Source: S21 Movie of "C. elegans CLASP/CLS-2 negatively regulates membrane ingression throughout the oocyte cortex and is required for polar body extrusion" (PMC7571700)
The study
The authors film living C. elegans oocytes, control and with spindle assembly defects, to ask how the meiotic spindle relates to the contractile ring that forms during polar body extrusion in meiosis I.

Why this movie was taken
It is the control for a comparison with cls-2 mutant oocytes. A control oocyte, cut out of the worm (ex utero), expresses mNeonGreen::ANI-1 (anillin, green), NMY-2::mKate2 (non-muscle myosin II, magenta) and mCherry::H2B (histone, chromosomes, also magenta). Myosin and chromosomes therefore share one colour. Spinning disk confocal stacks (1 µm z-spacing, 100x objective) were projected in 3D and rotated to look down on the contractile ring. The three panels carry no labels; by colour they appear to be green alone (left), overlay (middle) and magenta alone (right). Stacks were taken every 10 s according to the methods; 26 frames, no printed clock or scale bar.

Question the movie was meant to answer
Where are anillin and myosin relative to each other and to the chromosomes during meiosis I in a control oocyte, and how does this change over time?

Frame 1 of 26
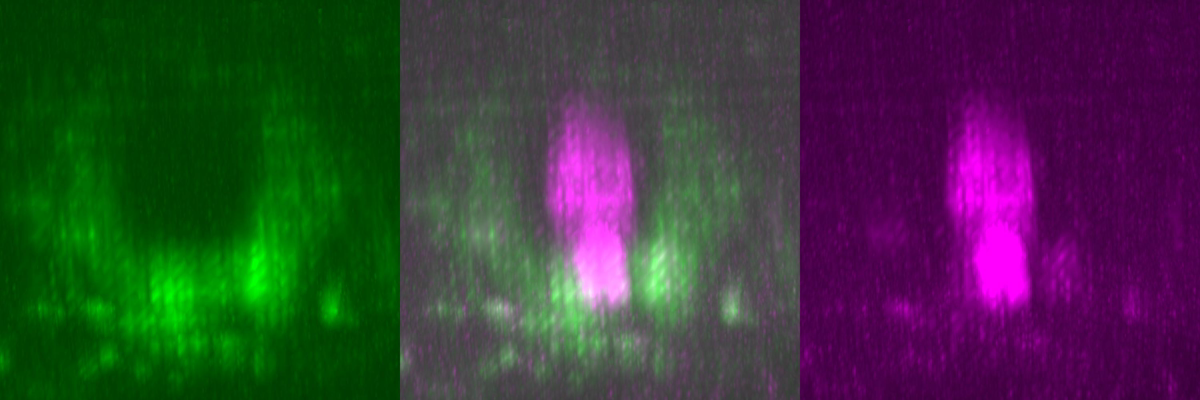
The egg is dividing very unequally: meiosis I must discard half of the homologous chromosomes into a tiny polar body. In C. elegans, a small spindle without centrosomes sits at the cortex, turns end-on to it and separates the chromosomes, while RhoA signalling builds an actomyosin ring in the overlying cortex. Myosin II (NMY-2) drives contraction; anillin (ANI-1) links actin, myosin and membrane and, from other work, helps turn the flat ring into a tube around the spindle midzone. This control asks where the ring lies relative to the chromosomes, for comparison with cls-2 mutants, which lack the CLASP needed for normal spindle assembly.

At this point anillin already borders an anillin-poor zone as a broad, patchy U, strongest along one edge and not visibly closed opposite, so the ring is probably still assembling, although tilt, projection or loss of signal with depth could hide part of it. Small outlying patches carry both anillin and weak myosin, probably cortical actomyosin clusters. The intense central signal is most likely chromatin, since it is compact and has no anillin of the same shape. Its dimmer lobe lies in the anillin-poor zone, while the brighter one lies across the ring's strong edge in this view. They may be separating chromosome sets in anaphase at different depths relative to the ring plane, but stretching along the optical axis makes this uncertain.

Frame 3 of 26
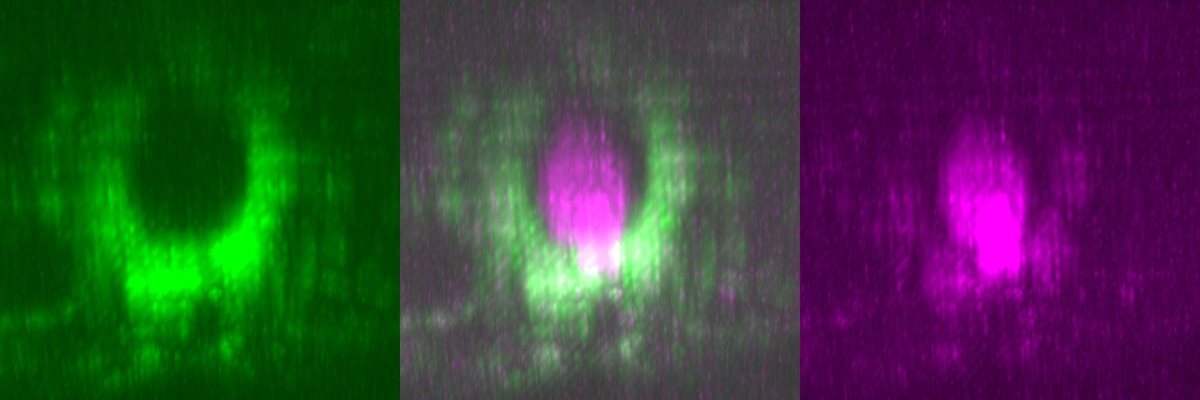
The oocyte is gathering its scattered anillin into a tighter contractile ring. Over about 20 s, anillin along the stronger edge of the U becomes much brighter and merges into two dense blocks, both side arms become better defined, and the anillin-poor zone narrows by roughly a fifth. This looks like assembly plus early constriction, with recruitment the larger change. The far side is still faint, so closure there remains unproven.

Weak NMY-2 signal now flanks the chromatin along the anillin arc, suggesting that motor and scaffold are accumulating together. RhoA probably recruits both, while contraction packs them closer. One outlying anillin-myosin patch fades nearly in place, which fits local disassembly better than visible transport into the ring, although movement between frames could be missed.

The dimmer chromatin lobe stays inside the anillin border, while the brighter lobe still lies across the ring's strong edge, and the two overlap more. The spindle axis may be turning toward our line of sight, or the chromosomes may be shifting with the cortex; this projection cannot separate those.

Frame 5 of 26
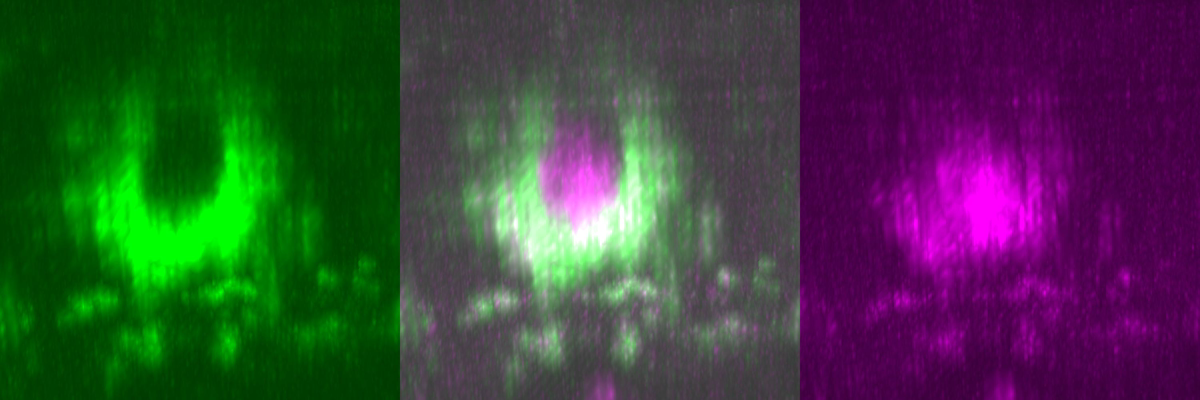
The contractile ring is now clearly constricting. The anillin-poor opening loses roughly a third of its width over about 20 s, narrowing in both steps, until the chromatin nearly fills it. The two anillin blocks fuse first into one continuous band, then the weaker side arm brightens, so recruitment is spreading around the ring while it shrinks. The dense edge also starts to sweep toward the faint far side, while the outlying cortical patches stay in place, so the visible closure comes mainly from that edge.

NMY-2 also gains ground, with patchy signal now flanking the chromatin where anillin is dense. Motor and scaffold thus largely overlap, and myosin pulling on actin probably drives the narrowing.

The two chromatin lobes merge into one dimmer, less sharply bounded mass. They may be lining up along our line of sight as the ring moves around the spindle, but added myosin signal blurs their edges.

Outside the ring, more anillin patches with weak NMY-2 appear and brighten, suggesting that contractile activity extends into the surrounding cortex. The earlier fading patch was therefore not part of a general clearing.

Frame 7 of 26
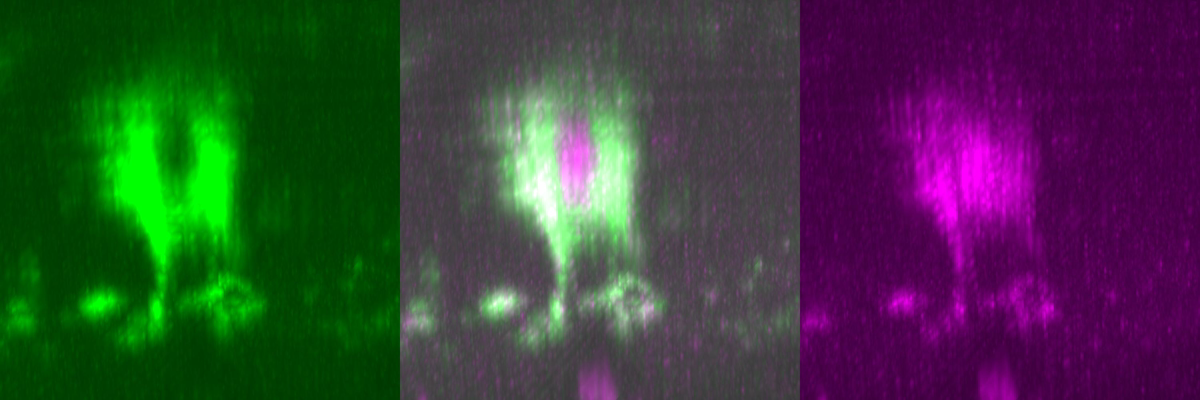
The contractile ring is closing fast and pulling away from the neighbouring row of cortical patches. Over about 20 s the anillin-poor opening loses roughly half its width, in two similar steps, becoming a slit between two dense anillin walls. The ring's outer width shrinks too, so the structure is contracting inward rather than only thickening. The ring and its chromatin-like centre shift together away from the patches, which stay put, so this is probably ingression or turning of the ring rather than drift of the whole egg. NMY-2 now spreads through both walls, consistent with myosin-driven constriction.

The anillin band joining the walls is still strong halfway through, then weakens; its anillin may be redistributing into the walls. A tapered strand containing anillin and NMY-2 spans the widening space between one wall and an outlying patch, as a cortical cable or membrane fold would if the withdrawing ring stretched it. Some outer patches fade while others compact, one into a small ring, so surrounding cortex is reorganizing.

The signal lacking anillin, probably chromatin, narrows with the opening and dims; it may be squeezed or moving along the ring axis. A second such signal grows at the field's edge, its identity unclear.

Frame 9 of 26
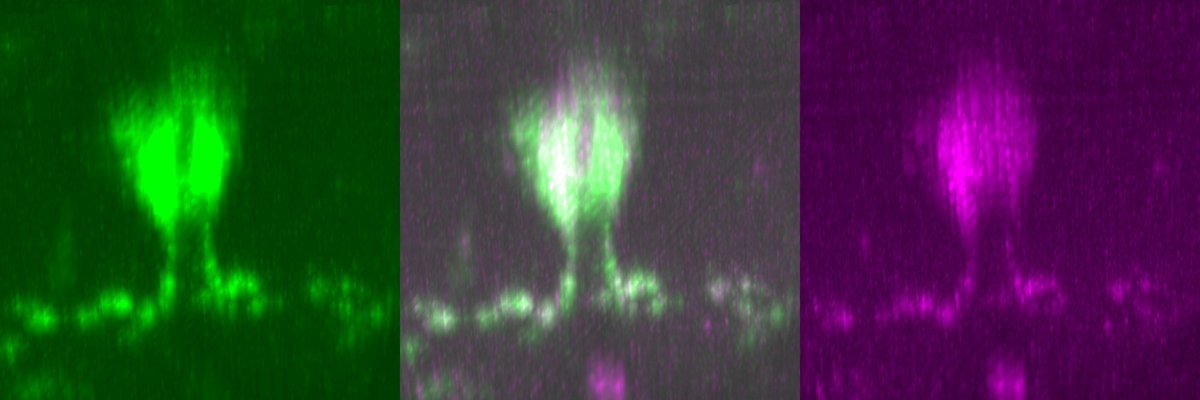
The contractile ring is nearing closure. Over about 20 s the anillin walls shrink their slit to less than half its width and draw their outer edges in too, so constriction continues. Faint anillin now bridges the formerly weak far side, making a closed ring more likely.

The brightest NMY-2/H2B signal shifts from the slit to the stronger anillin wall, so there it is probably mostly myosin, coincident with its scaffold. The chromatin-like signal in the slit shrinks to a thin trace; the chromosomes may have left the ring plane along its axis or be masked by the walls. The second anillin-free signal becomes compact beyond the cortical patches. It could be a chromosome set, but other controls in this study carry small bodies like it beside the ring that never join the segregating sets, so its identity stays open.

A second anillin strand, faint halfway and then distinct, joins the other wall to the cortical patches, with weak NMY-2, as the ring withdraws further from them. Because we look roughly down the ring axis, strands that run sideways are more easily cortical folds or cables linking ring to cortex than the walls of a tube along the spindle. The small outlying ring collapses into a clump.

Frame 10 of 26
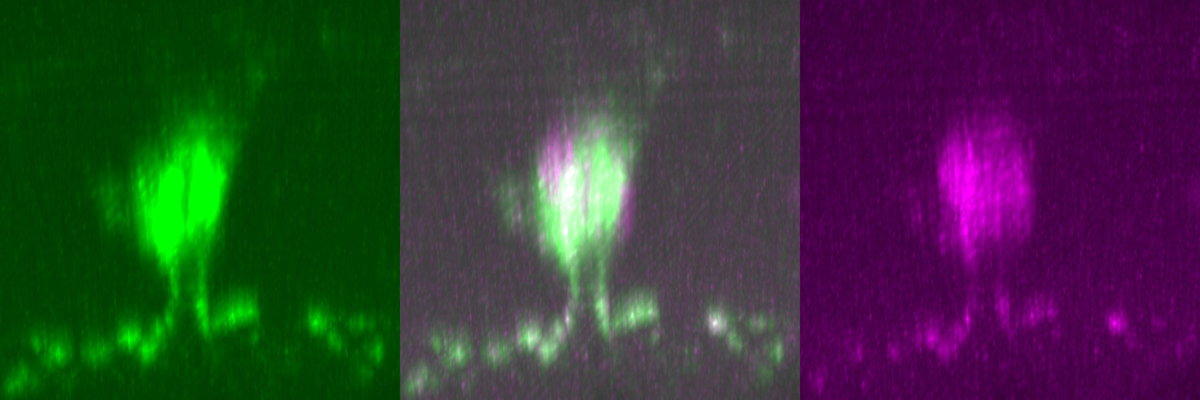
The contractile ring is nearly shut, and the paired strands draw together with it. In about 10 s the anillin walls reduce the slit to about half its width, leaving a hairline gap with no sign that the membrane has sealed. The strands become more parallel and close their spacing by roughly a third. Both curve into the row of cortical anillin-NMY-2 patches, so they probably mark two edges or folds of cortex being gathered toward the shrinking ring. Opposite sides of a single infold would look similar, and only a membrane marker could tell.

The stronger wall's outer shoulder thins to a faint, separate anillin patch, so anillin there is probably being shed or pulled inward. NMY-2/H2B signal spreads more evenly across both walls, with fringes lacking anillin; these could be chromatin, or movement between exposures. One outlying patch compacts and gains NMY-2, so cortical contractility persists.

The second anillin-free signal is no longer visible. The ring and the cortical patches shift together toward the edge where it lay, far enough to carry it out of the field, so its loss says nothing about its fate.

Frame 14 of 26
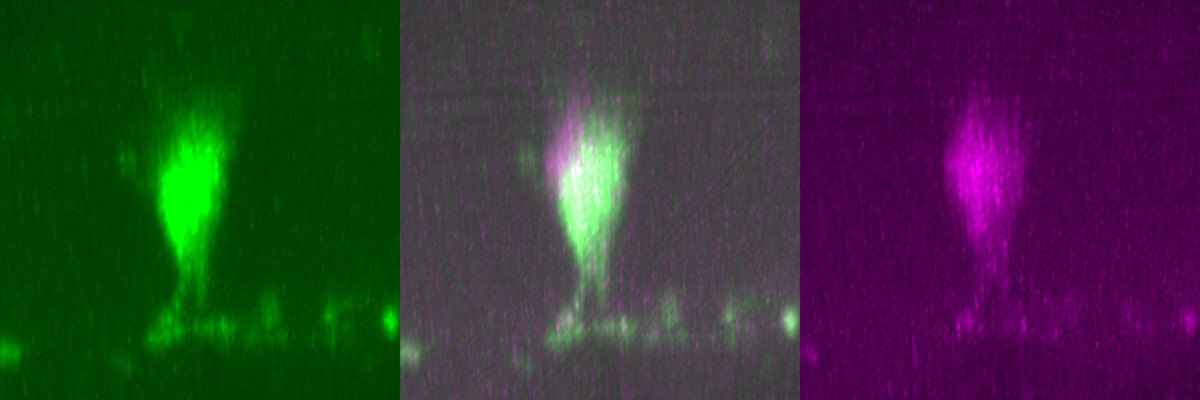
The contractile ring has closed to the limit of what we can resolve, but slowly. A hairline gap persists for about 30 s and is almost lost only at the end, as the anillin walls merge into one tapered mass. Its bright anillin could hide a narrow lumen, so this does not show membrane sealing. The mass narrows by more than a quarter with little shortening, as expected if a neck is tightening, although a tilted collapsed ring could look similar.

The paired strands converge and blend into the narrow end of the mass, so the cortex between them is being gathered into the neck; this fits closing folds or cables as well as one infolded furrow. Anillin patches now span the cortex between their bases, while many patches to one side fade or disperse, so contractile cortex is reorganizing around this neck.

NMY-2 largely narrows with anillin. An anillin-poor fringe on one flank lasts throughout, making movement between exposures, which I suggested earlier, an unlikely explanation. It is probably chromatin beside or behind the ring, but myosin remains possible.

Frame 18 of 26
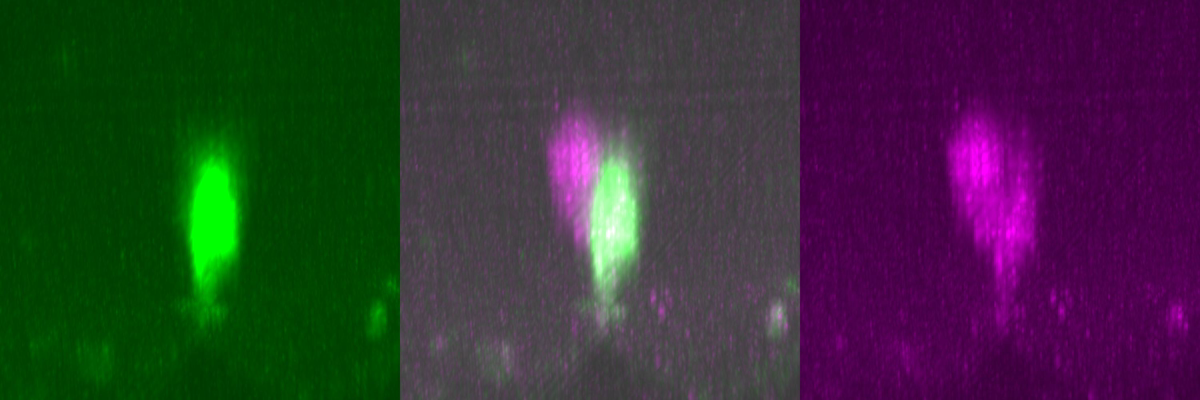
The contractile ring is settling from constriction into a compact, persistent rod. Over about 40 s the anillin mass narrows by about a fifth, with most of the change early, and its hairline gap disappears. The paired strands stay distinct at first, then merge into one short stalk ending in a faint anillin collar, so the gathered cortex has drawn together into a single link between the closed ring and the surface. Stretching along the optical axis exaggerates the rod's length, so a rounder body is possible. Anillin and NMY-2 both remain in it, so the closed ring is probably maturing into a midbody-like structure rather than disassembling; membrane sealing is still unproven.

The anillin-free fringe becomes a distinct lobe beside the rod's far end from the stalk, mainly in the second half, as the rod shifts sideways and the lobe moves less. Because NMY-2 still follows the rod, this lobe is most likely chromatin, but which chromosome set is unclear.

Most cortical patches around the stalk fade, while one outlying patch concentrates anillin and NMY-2 before dimming, suggesting that contractility near the neck is winding down, with local pulses persisting.

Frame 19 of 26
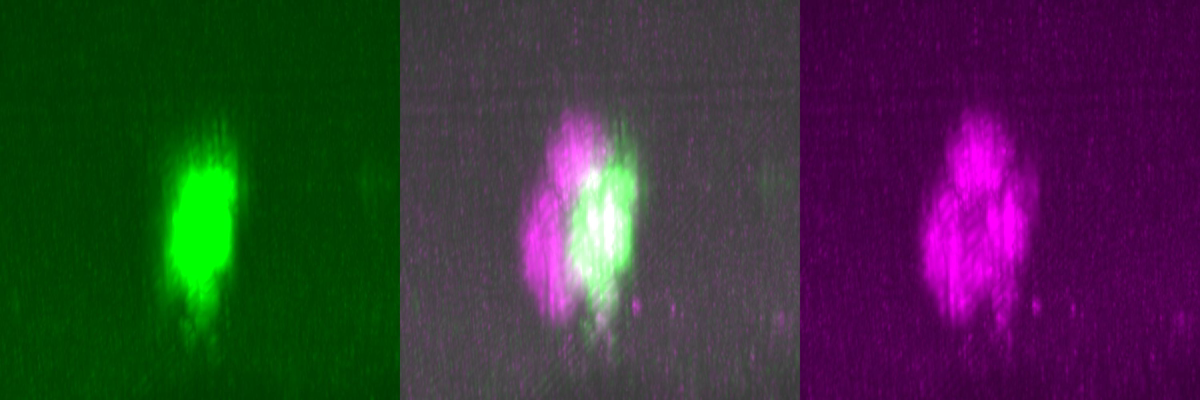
The chromosomes now appear as two masses beside the closed anillin rod, probably because the oocyte or its meiotic apparatus turned or moved further into the imaged volume. Within one 10 s step, a second large signal lacking anillin appears along the rod's flank, reaching toward the stalk, while the first lobe stays near the rod's far end. The anillin-free area roughly doubles, as expected if a whole second chromosome set came into view; myosin recruitment to a site without anillin would be a less likely explanation. These are plausibly the two separated chromosome sets, one for the polar body and one retained, but this view does not show which is which or place the rod clearly between them.

The rod shifts toward the new mass and looks about a third wider and brighter, with stronger NMY-2/H2B overlap. Total anillin and NMY-2/H2B signal both jump in this single step, so a change in view explains this more easily than sudden recruitment or reopening of the closed ring, and no gap returns. The stalk frays, its collar is lost and the outlying anillin patches nearly vanish together, so they may have left the imaged volume; their loss is weak evidence for contractility winding down.

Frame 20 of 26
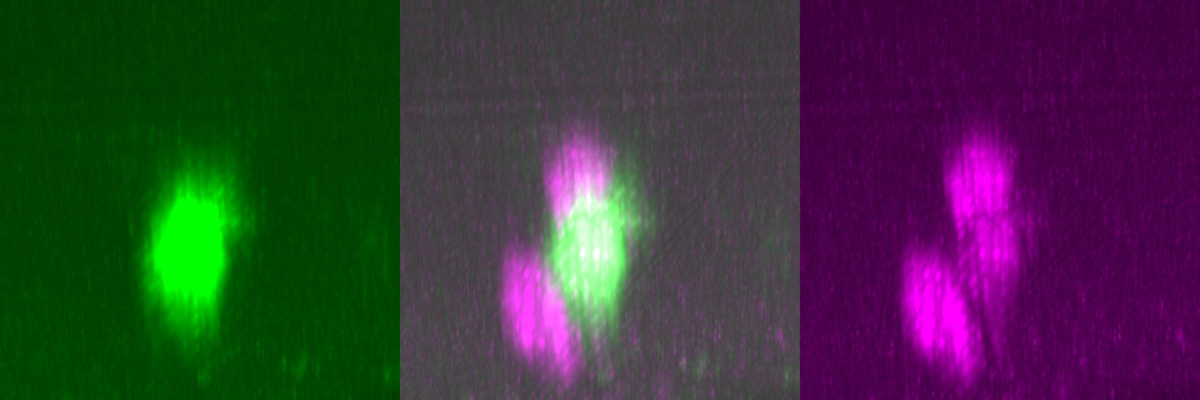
The two presumed chromosome sets now stand clearly apart, with the closed anillin structure largely between them. In 10 s the mass beside the rod pulls away from both the rod's flank and the far-end lobe, increasing the spacing between the two by roughly half. Anaphase separation may contribute, but the rod also shifts, shortens and broadens, so much of this fast step is probably the meiotic apparatus turning in our view.

This arrangement strengthens the idea that the ring closed around the midzone between segregating chromosomes, leaving one set on the polar body side and the other in the oocyte. Which is which remains unclear.

NMY-2/H2B signal within the rod dims as the mass moves off, so some of the earlier overlap was probably chromatin; the weaker signal still matching anillin is likely NMY-2 retained in a midbody-like structure. The anillin stalk fades further, while faint outlying anillin patches return, so their disappearance did not show that cortical contractility had ended.

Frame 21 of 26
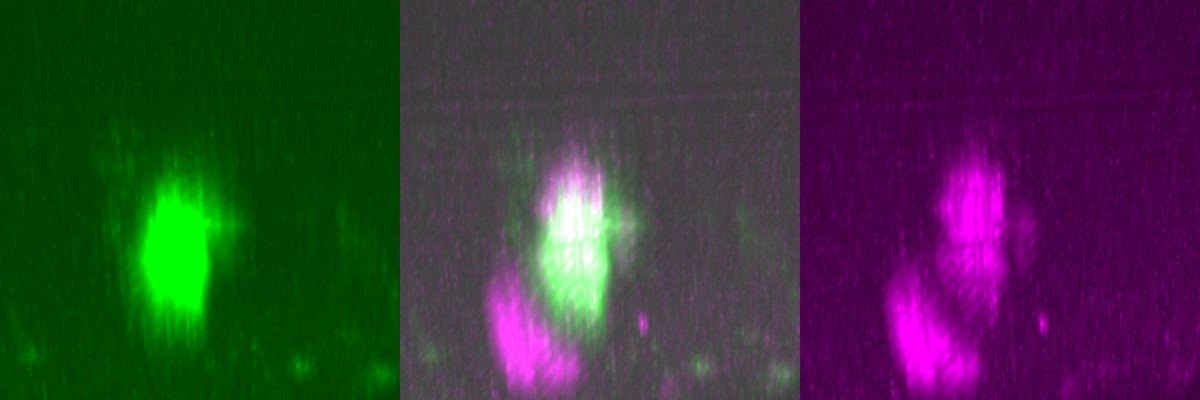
The two presumed chromosome sets hold their spacing over this 10 s, so the large jump in the previous step was probably mostly turning of the meiotic apparatus rather than rapid anaphase movement. The mass beside the rod and the anillin structure shift in roughly the same direction. The far-end lobe instead overlaps the anillin more deeply. Chromatin has probably come to lie in front of or behind the midbody-like structure, because the closed ring shows no gap through which it could re-enter. This also makes their "largely between" arrangement less clear in this view.

The anillin structure stays compact and bright, with weaker NMY-2/H2B signal along its length; some of that is probably retained myosin. A faint side shoulder now carries both anillin and weak NMY-2, perhaps furrow membrane or nearby cortex. Outlying anillin patches become clearer, supporting persistent cortical organization. A tiny spot without anillin is visible nearby; similar specks lay beside the stalk shortly before closure views changed, so it is probably a small body moving in and out of view rather than a new product of division.

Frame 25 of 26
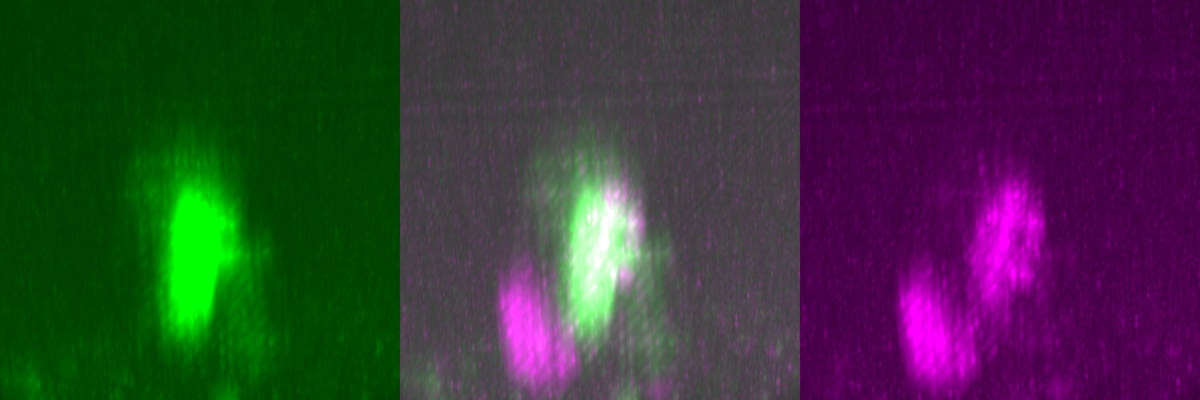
The closed anillin structure persists between the two presumed chromosome sets while the whole apparatus probably keeps turning. Over about 40 s, the far-end chromatin lobe slides across the anillin rod to the flank opposite the other mass, mostly in the first 20 to 30 s, and no gap opens in the anillin. The two masses end no farther apart than they began, so reorientation explains this better than further anaphase separation. This restores the "largely between" arrangement, consistent with a midbody-like structure around the former midzone, but polar body and oocyte sides remain unassigned.

The bright core of the anillin rod narrows gradually, by about a fifth over the interval, and looks more tapered at the end. It may be compacting, or it may be turning its thin side toward us. Weak NMY-2/H2B signal still follows its length, probably partly retained myosin. Its side shoulder first merges into the rod, then faint anillin extends along that flank, perhaps furrow membrane. The tiny anillin-free spot is gone within 10 s, and outlying anillin patches shift or fade unevenly.

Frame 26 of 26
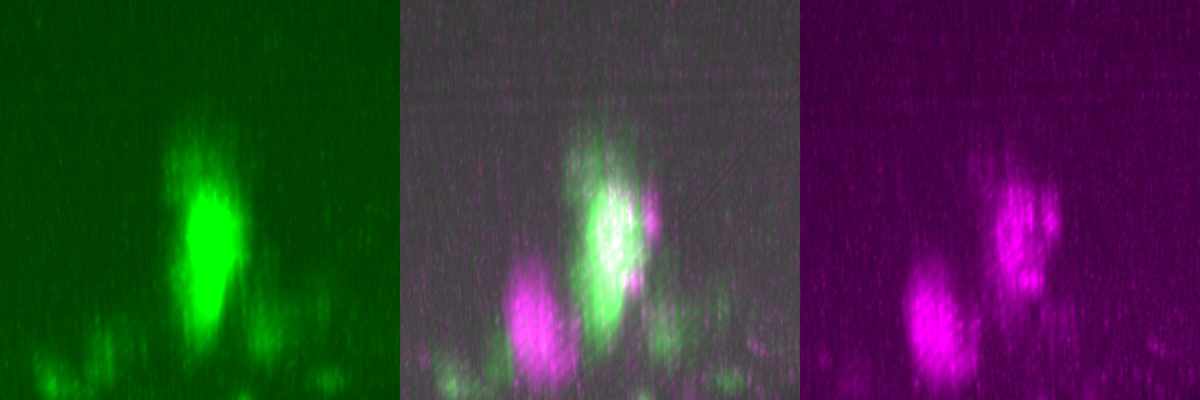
The closed anillin structure ends the movie as a compact, tapered rod, with no sign of reopening. Over this 10 s the rod and both presumed chromosome sets shift the same way and the sets keep their spacing, so the apparatus probably moved as a unit, without further anaphase separation. One set stays clear of the rod. The other now overlaps it more, leaving small anillin-free clumps along the opposite flank, which may be individual chromosomes; NMY-2 within the rod cannot be told apart from this chromatin.

Anillin patches brighten on both sides of the rod's narrow end, so the nearby cortex probably remains organized, although returning to the imaged volume could look the same.

Overall, anillin and NMY-2 first surround the chromosomes as an open ring, constrict together, and end as a midbody-like rod that appears to lie between the two sets. Abscission and the identity of each set remain unshown.

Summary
An oocyte in meiosis I uses a small cortical spindle to separate homologous chromosomes and an actomyosin ring to pinch one set into a polar body. Anillin links actin, myosin and membrane; NMY-2 probably provides the contractile force. Times assume 10 s per frame.

At 0 s, anillin forms a broad, patchy U around the chromatin. By about 20 s it is denser, and weak NMY-2 flanks the chromatin. Both proteins then constrict together, leaving a slit by 60 s and a hairline gap by 90 s. The gap is almost gone by 130 s, so closure slows near its end. From about 20 to 80 s the ring's dense edge also moves away from a stationary row of cortical patches, and anillin-NMY-2 strands span the widening space, then converge into one stalk. From about 170 s a compact anillin rod persists. A second chromatin mass comes into view at 180 s, together with a jump in both signals that points to a change in view. Two presumed chromosome sets flank the rod at 190 s, after a fast shift that is probably mostly reorientation. No reopening appears by 250 s; abscission remains unshown.

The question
The movie answers this partly. Anillin and the resolvable NMY-2 largely overlap throughout: in the outlying patches (frame 1), the constricting walls and strand (frame 7), and the closed mass (frame 14). At first one chromatin lobe lies inside the anillin border and a brighter one lies across its strong edge; the merged signal then narrows within the slit (frames 1–7). After closure, two anillin-free masses, probably the separated sets, lie largely on opposite sides of the anillin rod (frames 20 and 25), although one overlaps it in frames 21 and 26. This agrees with other work, in which the ring constricts between separating chromosomes (PMC10569601). The shared chromosome-myosin signal obscures NMY-2 near chromatin, and tilt and stretching along the optical axis limit depth. Passage of one set through the ring, and which set enters the polar body, are not shown.

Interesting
1. Anillin strands join the ring to cortical patches, pair up and merge into a stalk (frames 7–18). They are probably cortical folds or cables stretched between the ring and the surrounding cortex: in other controls of this study, two to four such strands run sideways from the ring in end-on views, once while its hole is still open. Walls of a membrane tube are less likely but not excluded. Confidence is moderate. A membrane marker with finer z-sampling, with and without anillin depletion, would test this.

2. Anillin and NMY-2 patches outside the ring brighten, compact and fade, and one small ring collapses into a clump (frames 7–9). The meiotic ring is known to form within a larger contractile cortical network (PMC10569601), so these may be local RhoA-driven pulses. That they change is clear, but the cause is a guess. Faster imaging with active-RhoA and actin reporters, plus acute RhoA or myosin inhibition, would test it.

3. Anillin is denser along one edge early, the opposite side stays faint until about 80 s, and closure appears to proceed mainly from the dense edge. In the one-cell zygote, anillin helps make furrowing one-sided (PMC12013513); whether it does so here is unknown. Confidence is low, since the two sides differ along the optical axis, where tilt, projection or loss of signal with depth could produce the difference. Imaging rings face-on with a spindle marker, then comparing anillin distribution with spindle tilt across oocytes, would test it.

